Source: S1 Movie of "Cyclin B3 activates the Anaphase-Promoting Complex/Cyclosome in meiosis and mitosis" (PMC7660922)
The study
The authors ask what Cyclin B3, a partner of the cell-cycle kinase Cdk1, does in cell division. They use mutant flies, early embryos and cultured Drosophila cells in which Cyclin B3 is depleted by RNAi.

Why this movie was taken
It is the control for the RNAi experiments in cultured cells. A live D-Mel (d.mel-2) cell was transfected with double-stranded RNA made from the bacterial kanamycin resistance gene (KAN), so Cyclin B3 is not targeted. The cell expresses Lamin-GFP (green), which marks the nuclear envelope, and H2A-RFP (magenta), a histone that marks the chromosomes. Three panels show the same field: Lamin-GFP on the left, H2A-RFP in the middle, merge on the right. Spinning-disk confocal; each frame is a projection of 3 focal planes through the nucleus. Frames are 3 min apart; the printed clock runs from -75 to 99 min. Scale bar 10 µm.

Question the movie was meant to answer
How do the nuclear envelope and the chromosomes of a control cell change over time, and when does each change happen?

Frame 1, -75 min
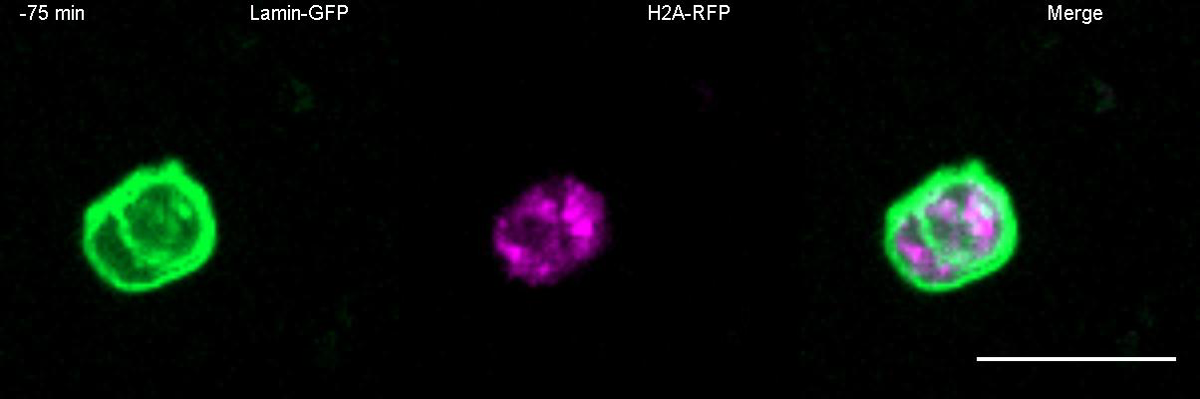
The cell is still in interphase, or at the latest just entering prophase, because its nucleus is closed and its chromatin has not resolved into separate chromosomes. Lamin-GFP forms a continuous rim around a nucleus about 6-7 µm across, with one small outward bump. A lamin sheet also crosses the interior, most likely an infolding of the envelope, which extra lamin can promote; a three-plane projection cannot show its full shape. H2A-RFP fills the enclosed space unevenly: the denser clumps are probably heterochromatin, and a dim region may be the nucleolus.

Lamin filaments line the inner nuclear membrane, supporting the envelope and anchoring chromatin. At mitotic entry, Cdk1 bound to its cyclins phosphorylates lamins and pore proteins while chromosomes condense. In Drosophila cells the envelope opens only partly at first, so lamina remnants can persist around the spindle. Later the APC/C, a ubiquitin ligase, targets securin and mitotic cyclins for destruction; sisters separate, Cdk1 activity falls, phosphatases take over and lamina reassembles on the daughter chromatin.

Cyclin B3 is one of those cyclins and is untouched here, as the KAN dsRNA has no target in the fly. This cell should therefore supply the normal timing of lamina loss, chromosome segregation and nuclear reassembly against which depleted cells are judged.

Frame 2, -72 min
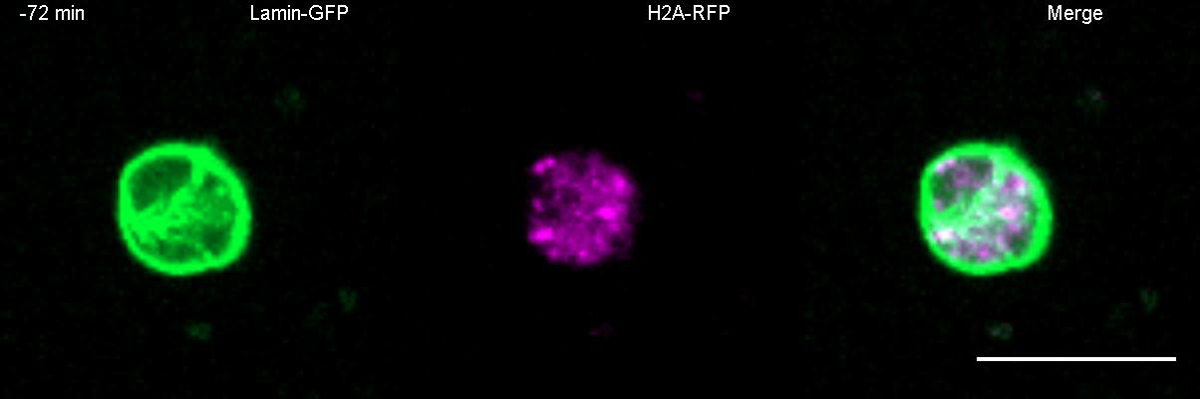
The nucleus stays closed and intact, but it has shifted about 2 µm in three minutes and probably turned as well. Lamin-GFP still forms an unbroken rim at about the same diameter, so the lamina has not begun to disassemble. The outline is rounder, the outward bump is gone, and the inner lamin sheet now branches across the middle, walling off a chamber with little chromatin.

The simplest explanation is that the nucleus has rotated or the whole cell has rolled, bringing another part of the same infolding into the three imaged planes. Microtubule motors and actin can push and turn interphase nuclei, and these loosely attached cells can also move bodily; without a cell-surface marker the two cannot be separated. Real reshaping of the flexible envelope may contribute too.

H2A-RFP clumps look smaller and more scattered, but a new viewing angle could cause that. No separate chromosomes have resolved, so condensation cannot be claimed yet.

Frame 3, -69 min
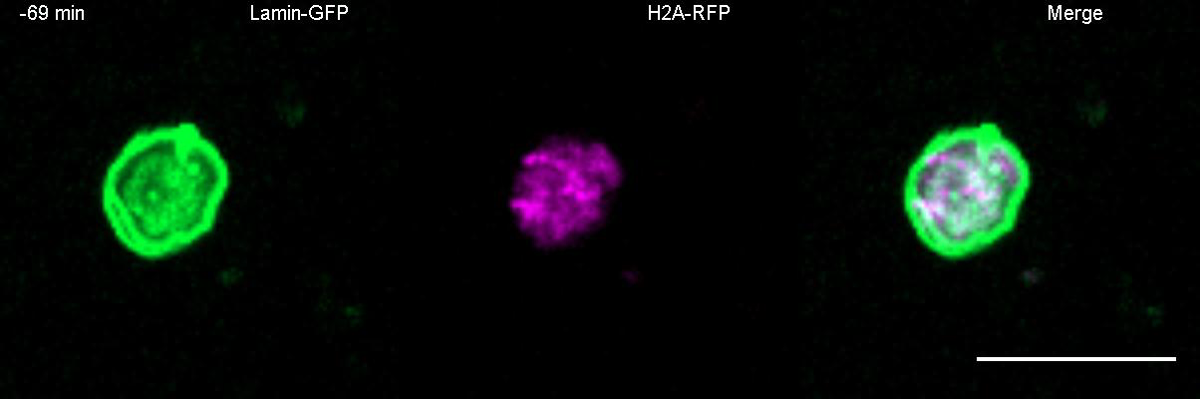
The nucleus remains closed and keeps moving, drifting a little over 1 µm further while the fold in its envelope presents a different face. Lamin-GFP still makes an unbroken rim of about the same size, so the lamina has not started to come apart. The broad inner sheet has given way to a short spur running inward from a lamin-rich bump on the rim, fainter lamin across the interior, and a second lamin layer along part of the edge.

A bump that returns after one frame fits a folded nucleus turning through the imaged planes, though it may not be the same bump. The chromatin-poor chamber noted earlier now looks like one view of this fold, not a lasting compartment. The interior lamin is probably envelope seen face-on; lamin released by early phosphorylation is possible, but the strong rim gives no support for that.

H2A-RFP clumps look more connected, still without separate chromosomes, so prophase remains unproven.

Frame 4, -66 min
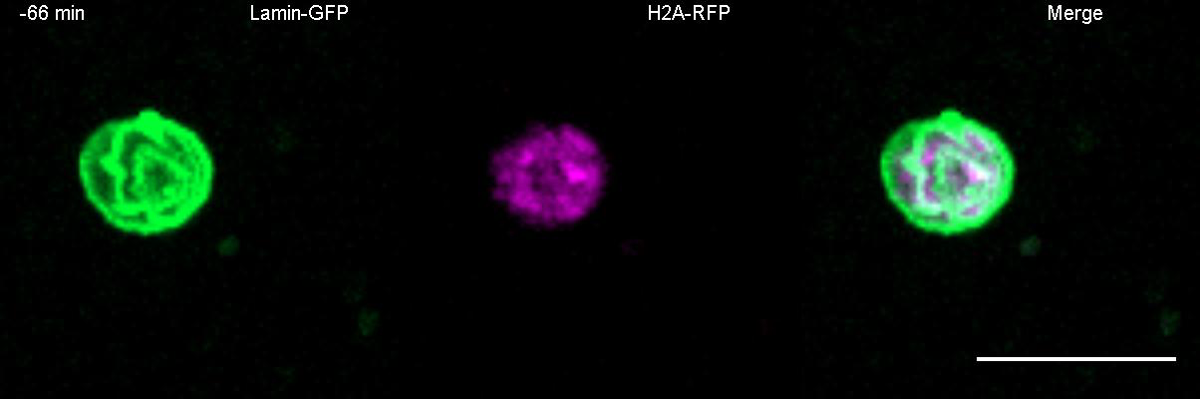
The nucleus is still closed and still moving, about 1.3 µm further, and its envelope proves more deeply folded than a single spur suggested. Lamin-GFP keeps an unbroken rim of similar size, while several bent sheets now cross the interior, some reaching the rim near the lamin-rich bump. The bump has lasted two frames, so it may mark where the envelope tucks inward.

The interior haze of the last frame has given way to sharp lines. This favours folded membrane seen first face-on and then edge-on as the nucleus turns, and weakens the idea of lamin freed by early phosphorylation. Active refolding within three minutes remains possible.

H2A-RFP lies largely in the spaces between the sheets, as expected if the folds exclude chromatin. A dim central patch, poor in both markers, could be the nucleolus. The chromatin is clumped but not resolved into chromosomes, so nothing yet shows mitotic entry.

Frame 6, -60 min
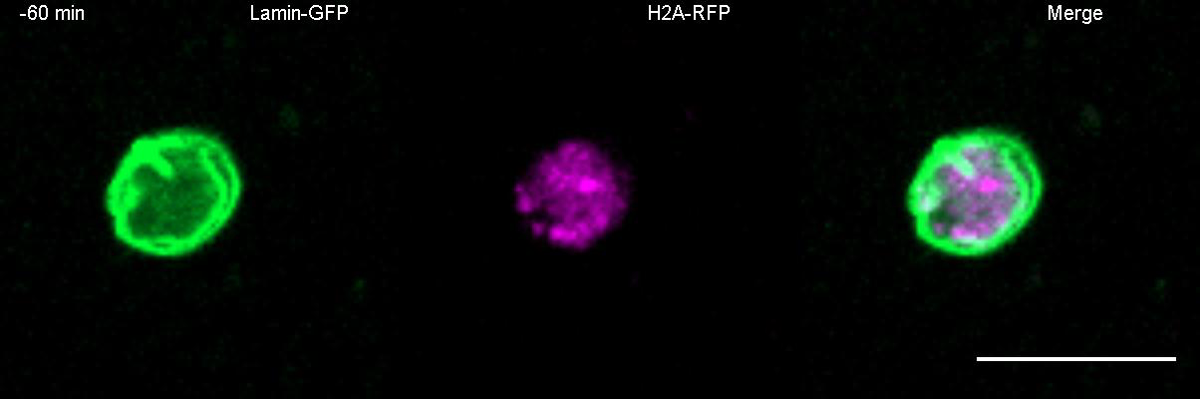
The nucleus is still closed and in interphase, or in prophase too early to recognise, while its folded envelope continues to turn or rearrange. It has travelled about 1.5-2 µm in six minutes, and Lamin-GFP keeps a strong, unbroken rim of similar diameter. Most of the sheets crossing the interior are gone from view. A short spur remains, rooted in the thickest lamin patch, which supports the idea that the envelope tucks inward there; a second lamin layer runs beside the opposite rim.

The sheets were lost mostly in the first three minutes, while the spur then held its place as a ragged fold beside it flattened toward the rim. Tilting could take folds out of the imaged planes, but such uneven change makes some local reshaping more plausible than before. The faint interior lamin, with the rim intact, is not evidence of disassembly.

One dense H2A-RFP clump, probably heterochromatin, persists, and a chromatin-poor pocket now lies against the rim, possibly the nucleolus. No separate chromosomes are resolved.

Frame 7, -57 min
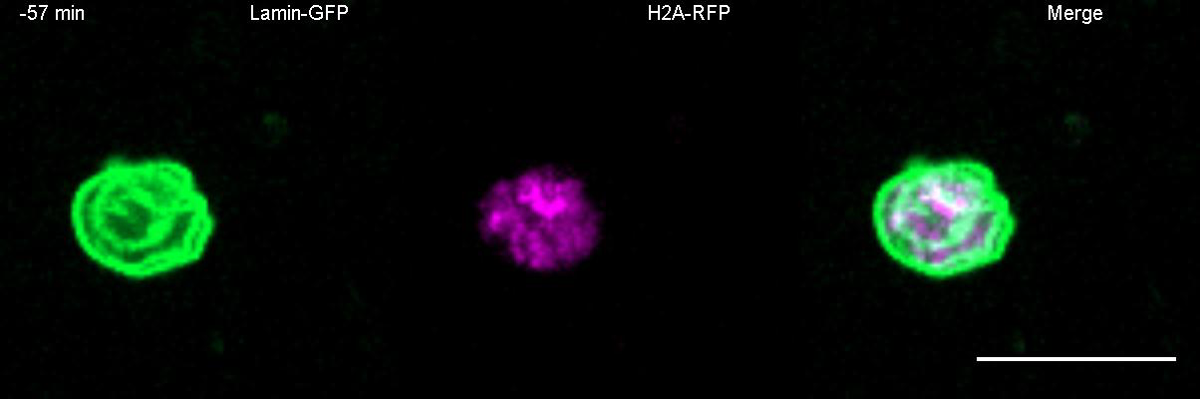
The nucleus is still closed, and the envelope folds that were out of view three minutes ago are back, so they had probably turned out of the imaged planes, not flattened away. The nucleus has moved about 2 µm, one of its larger steps so far. Lamin-GFP still forms an unbroken rim, now longer than wide (about 7 by 6 µm) and notched on one side, where an inner sheet reaches the edge. That is where an infolding would open to the cytoplasm, though some real deformation by cytoskeletal forces is also possible.

Inside, lamin makes a nearly complete loop parallel to the rim. It could be a deep, cup-like fold, but three stacked planes through a curved nucleus can also give nested outlines, so the "second layers" noted earlier need not all be folds.

H2A-RFP lies on both sides of the loop, so the loop does not enclose all the chromatin. A dense clump persists, without resolved chromosomes; mitotic entry is still not visible.

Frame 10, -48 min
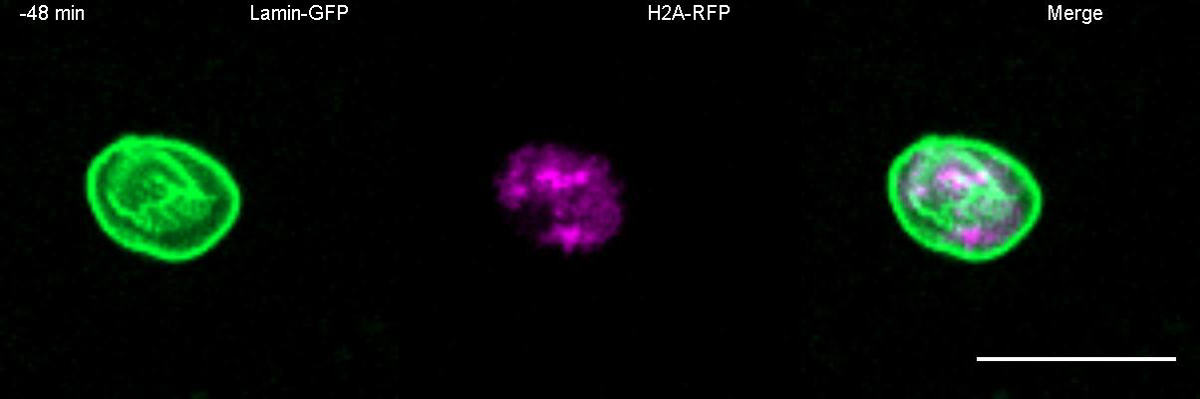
The nucleus is still closed, and over nine minutes its outline has smoothed while the deep folding inside persists. Lamin-GFP keeps a sharp, unbroken rim, so lamina disassembly has not begun. The notch was lost by -51 min, when a bulge showed briefly on the opposite side; the rim is now a smooth oval, about 7.7 by 6.3 µm. An elongated nucleus turning its longer side into view could explain this, as could relaxation of a local dent; real swelling is possible but unproven.

Inside, straight-edged sheets gave way to diffuse lamin at -51 min, then to a ragged fold now largely separated from the rim. It meets the rim only near a thickened lamin patch, so the fold's mouth may lie there or outside the imaged planes. Return of sharp sheets again argues against freed lamin.

H2A-RFP is patchier, with dense clumps and a chromatin-poor pocket near the rim, possibly the nucleolus. Early condensation could contribute, but without resolved chromosomes prophase cannot be claimed.

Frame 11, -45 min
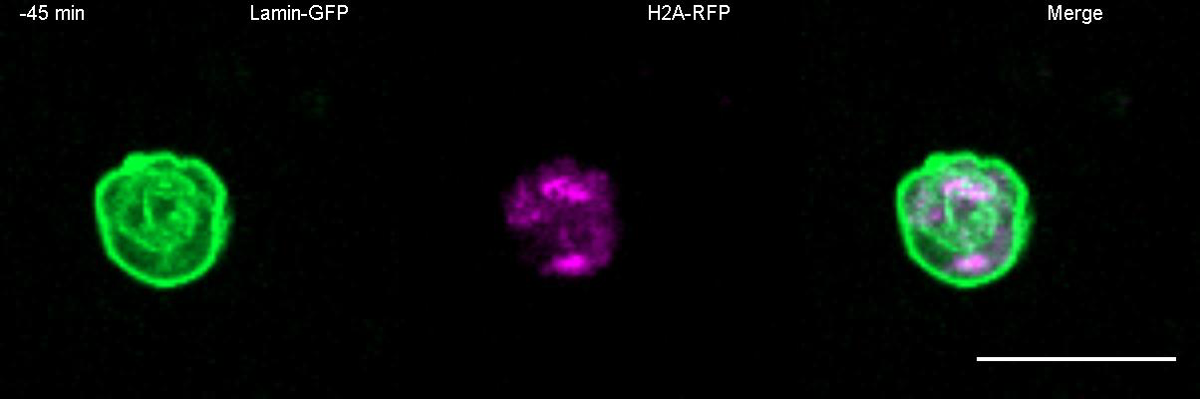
The nucleus is still closed, but its envelope has become less even. The smooth oval is now a rounder outline, about 6.6 by 6.8 µm, scalloped and shallowly notched beside the thickened lamin patch, with a faint lamin bleb on another side. Lamin-GFP remains a strong, unbroken rim, so the lamina is not disassembling.

This time several landmarks keep roughly their relative places: the lamin patch, two dense H2A-RFP clumps and the chromatin-poor pocket against the rim. The nucleus has therefore probably not turned far, which makes real deformation more likely than in earlier intervals. The clumps also lie farther apart, about 3.6 µm instead of 3, along the axis that lengthened. Cytoskeletal forces could buckle a flexible, lamin-rich envelope this way, though a tilt could produce some of the same change.

Inside, the ragged fold now appears as nested, curved sheets around a small chromatin-poor patch. The clumps look denser, but no chromosomes have resolved, so prophase remains unproven.

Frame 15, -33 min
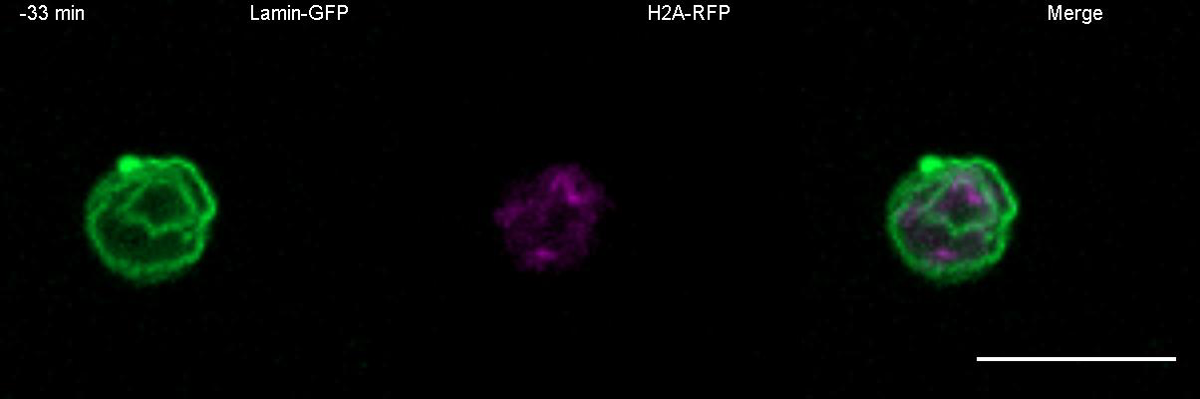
The nucleus is still closed, and its envelope is being dented and released within minutes, probably by cytoskeletal forces. After a smoother outline at -42 min, Lamin-GFP shows a kink near one H2A-RFP clump at -39, notches on another side at -36, and now a pointed corner. The thick lamin patch and the two main chromatin clumps keep roughly their relative places, so a large turn is unlikely and real deformation is favoured. Centrosomal microtubules can indent the envelope in prophase, but nothing here identifies them.

The lamin patch is now a compact knob, probably a bleb or tight fold. The inner sheet goes from a nearly complete loop to an angular fold around the upper clump, which suggests that the infolding is buckling too.

The rim is fainter and fuzzy on one side, and the nucleus looks about 10% smaller. Because H2A-RFP dims as well, a focus shift, perhaps with bleaching, explains this better than lamina disassembly. No chromosomes have resolved, so mitotic entry remains unproven.

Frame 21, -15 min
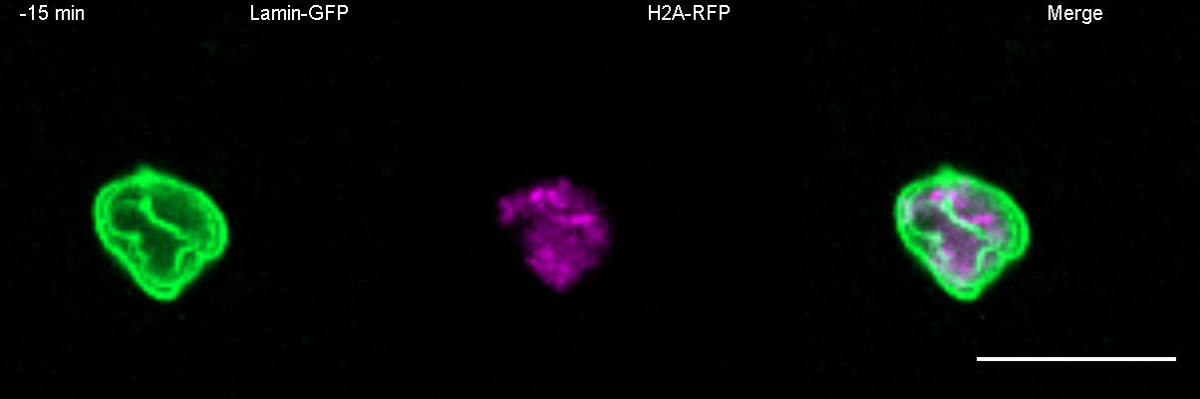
The nucleus is still closed but now strongly deformed; the cell could be nearing prophase, although its chromatin does not yet show it. The corner seen at -33 was gone by -30, and the nucleus stayed nearly round until -24. One side then dented at -21 and folded into a deep cleft by -18, leaving a bean shape; at -15 the cleft is shallower and the nucleus tapers to a blunt point. The lamin knob marks roughly the same site throughout, so this is real bending, not just turning. Centrosomal microtubules and dynein are known to indent prophase envelopes and are good candidates, but neither is labelled.

Lamin-GFP remains an unbroken rim with sharp inner sheets, so the lamina has bent without opening. H2A-RFP has brightened and shows clumps and short strands, but the contrast between clumps and background is no greater than in the interphase views from -75 to -45, so condensation is not established. Lamin-GFP brightened in parallel, so better focus explains much of the change; this recovery also makes bleaching an unlikely cause of the earlier dimming. Individual chromosomes are still not resolved.

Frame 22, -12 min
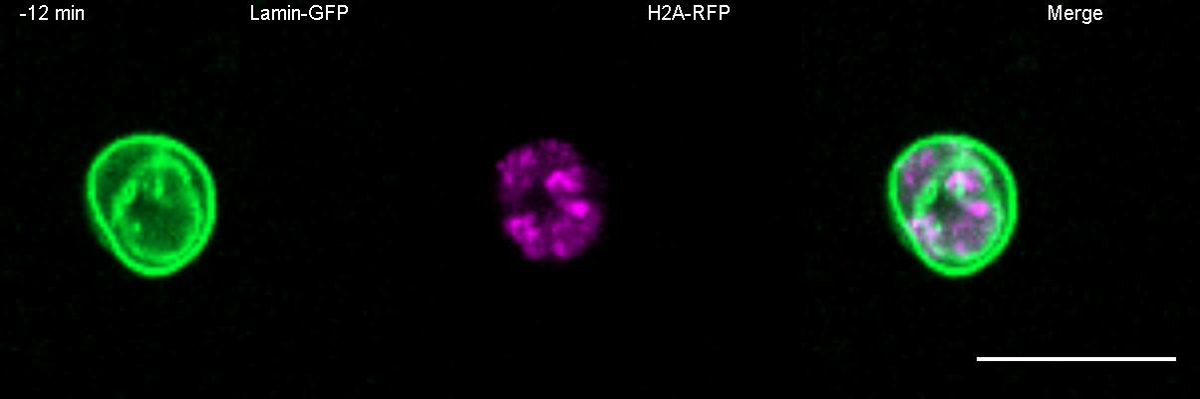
The nucleus has sprung back from its bent shape to a smooth oval, and its chromatin lies in several distinct clumps, though prophase is not yet certain. The blunt point, the remaining cleft and the lamin knob are all gone, and the nucleus has shifted about 1.5 µm. Forces on the envelope have probably eased, letting the lamina recoil, but with the knob lost as a landmark, turning must contribute or could even explain much of the change.

Lamin-GFP still forms a sharp, unbroken rim, so the lamina has not opened. Inside, the angular sheets have become a softer, nearly complete loop, probably the same deep fold seen partly face-on; slight early loosening of lamin cannot be excluded, though the firm rim argues against it.

H2A-RFP now forms several thick clumps around a chromatin-poor centre, possibly the nucleolus. The dark gaps between them could mark early condensation, but the clumps stand out no more than they did at -45 min, when a turning interphase nucleus with large heterochromatin clumps gave a similar picture. Individual chromosomes are still not resolved.

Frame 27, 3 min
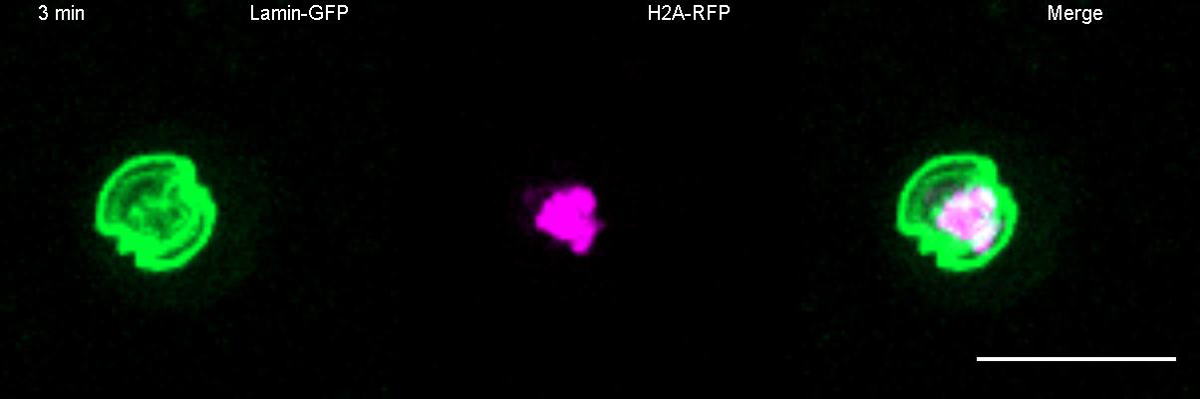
The cell has entered mitosis and is probably now in prometaphase: its chromosomes have condensed and its envelope has begun to leak while most of the lamina stays in place. The nucleus showed shallow dents at two roughly opposite sites by -9 min, so any easing of force at -12 was brief; both are deep at 3. H2A-RFP formed thick masses at -6 and bright, lumpy arms by -3, which establishes prophase; it then drew together into a mass about 3.3 µm wide, lying between the two dents.

A trace of Lamin-GFP outside the nucleus at -3 becomes a clear haze at 0 and spreads through the surrounding cytoplasm by 3 min. Some lamin has probably been freed by Cdk1 phosphorylation and escaped through leaky pores or breaks. The rim is ragged and thickened at the dents, though no clear gap is resolved. These sites probably face the centrosomes, whose microtubules could push in and gather the chromosomes; neither is labelled. In Drosophila S2 cells, the envelope opens first at the poles and is heavily folded there, probably by astral microtubules (PMC6003134). The persistent rim fits that partial opening.

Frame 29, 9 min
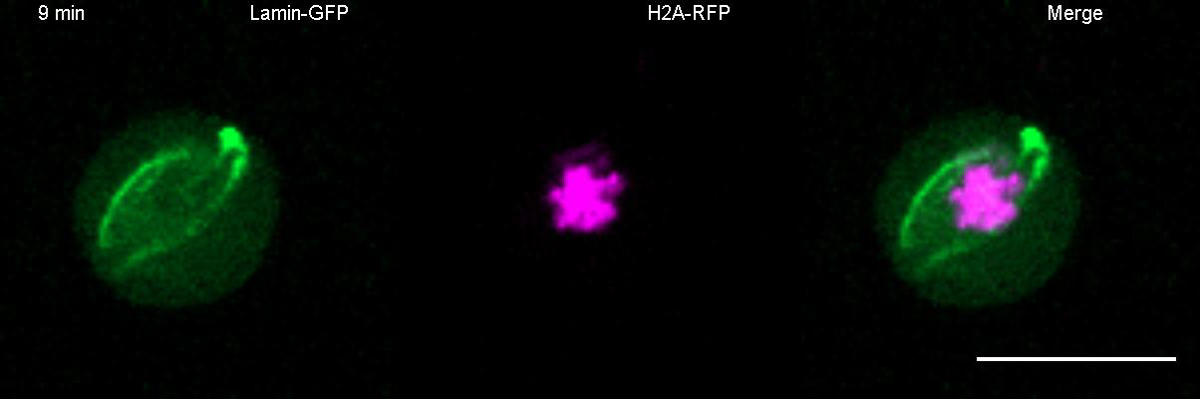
The cell is deep in prometaphase, and most of its lamina is now breaking down. At 6 min the Lamin-GFP rim was still bright and nearly continuous, though the nucleus had stretched into an oval along the line joining the two former dents. By 9 min the rim has thinned and faded, while freed lamin fills the round, roughly 10 µm cell. A rise in the cytoplasm as the rim fades points to lamina disassembly, probably by Cdk1 phosphorylation, not loss of focus.

The remnant is now spindle-shaped, about 9-10 µm long, with gaps at or near both ends and a lamin-rich knob beside one. This strengthens the idea that centrosomes lie there, with a growing spindle stretching the envelope from within, though microtubules are unlabelled.

H2A-RFP chromosomes loosened at 6 min, then regrouped into a central rosette with projecting arms. They are probably attaching to the spindle; no narrow metaphase plate is visible, although one seen obliquely could look like this.

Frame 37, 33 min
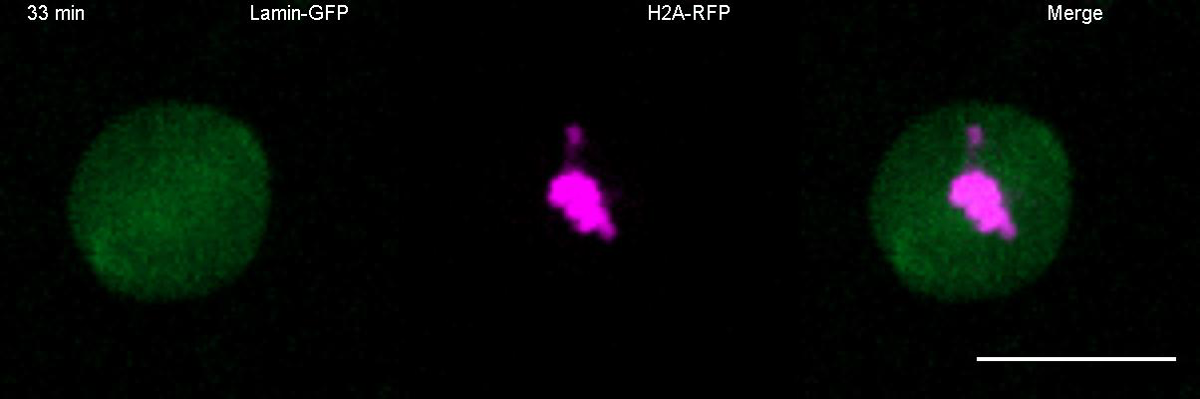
The cell has finished dismantling its visible lamina and is now aligning its chromosomes, in late prometaphase or near metaphase. The two processes differ in speed: by 12 min the Lamin-GFP rim is reduced to faint fragments and a smaller knob, and by 18 min nearly all the lamin is dispersed, consistent with high Cdk1 activity. Two weak patches remain near the former gaps, one fading; they are probably envelope remnants at the unlabelled spindle poles, where S2 cells keep such remnants in late prometaphase (PMC6003134). The dispersed lamin is not quite even: it is about 30% denser along the line joining the patches than across it, so the spindle region may retain some of it.

Over the slower phase, H2A-RFP chromosomes gather from a ragged cluster with projecting arms into a compact band about 4 by 2.3 µm, roughly perpendicular to that line. This is the geometry expected of a metaphase plate, seen somewhat obliquely.

A faint strand outside the band, distinct from 15 min, now ends in a brighter spot about 2 µm away. It could be a long chromosome arm or an unaligned chromosome partly out of focus. If the latter, the spindle checkpoint may be restraining APC/C. Sister chromatids have not visibly separated.

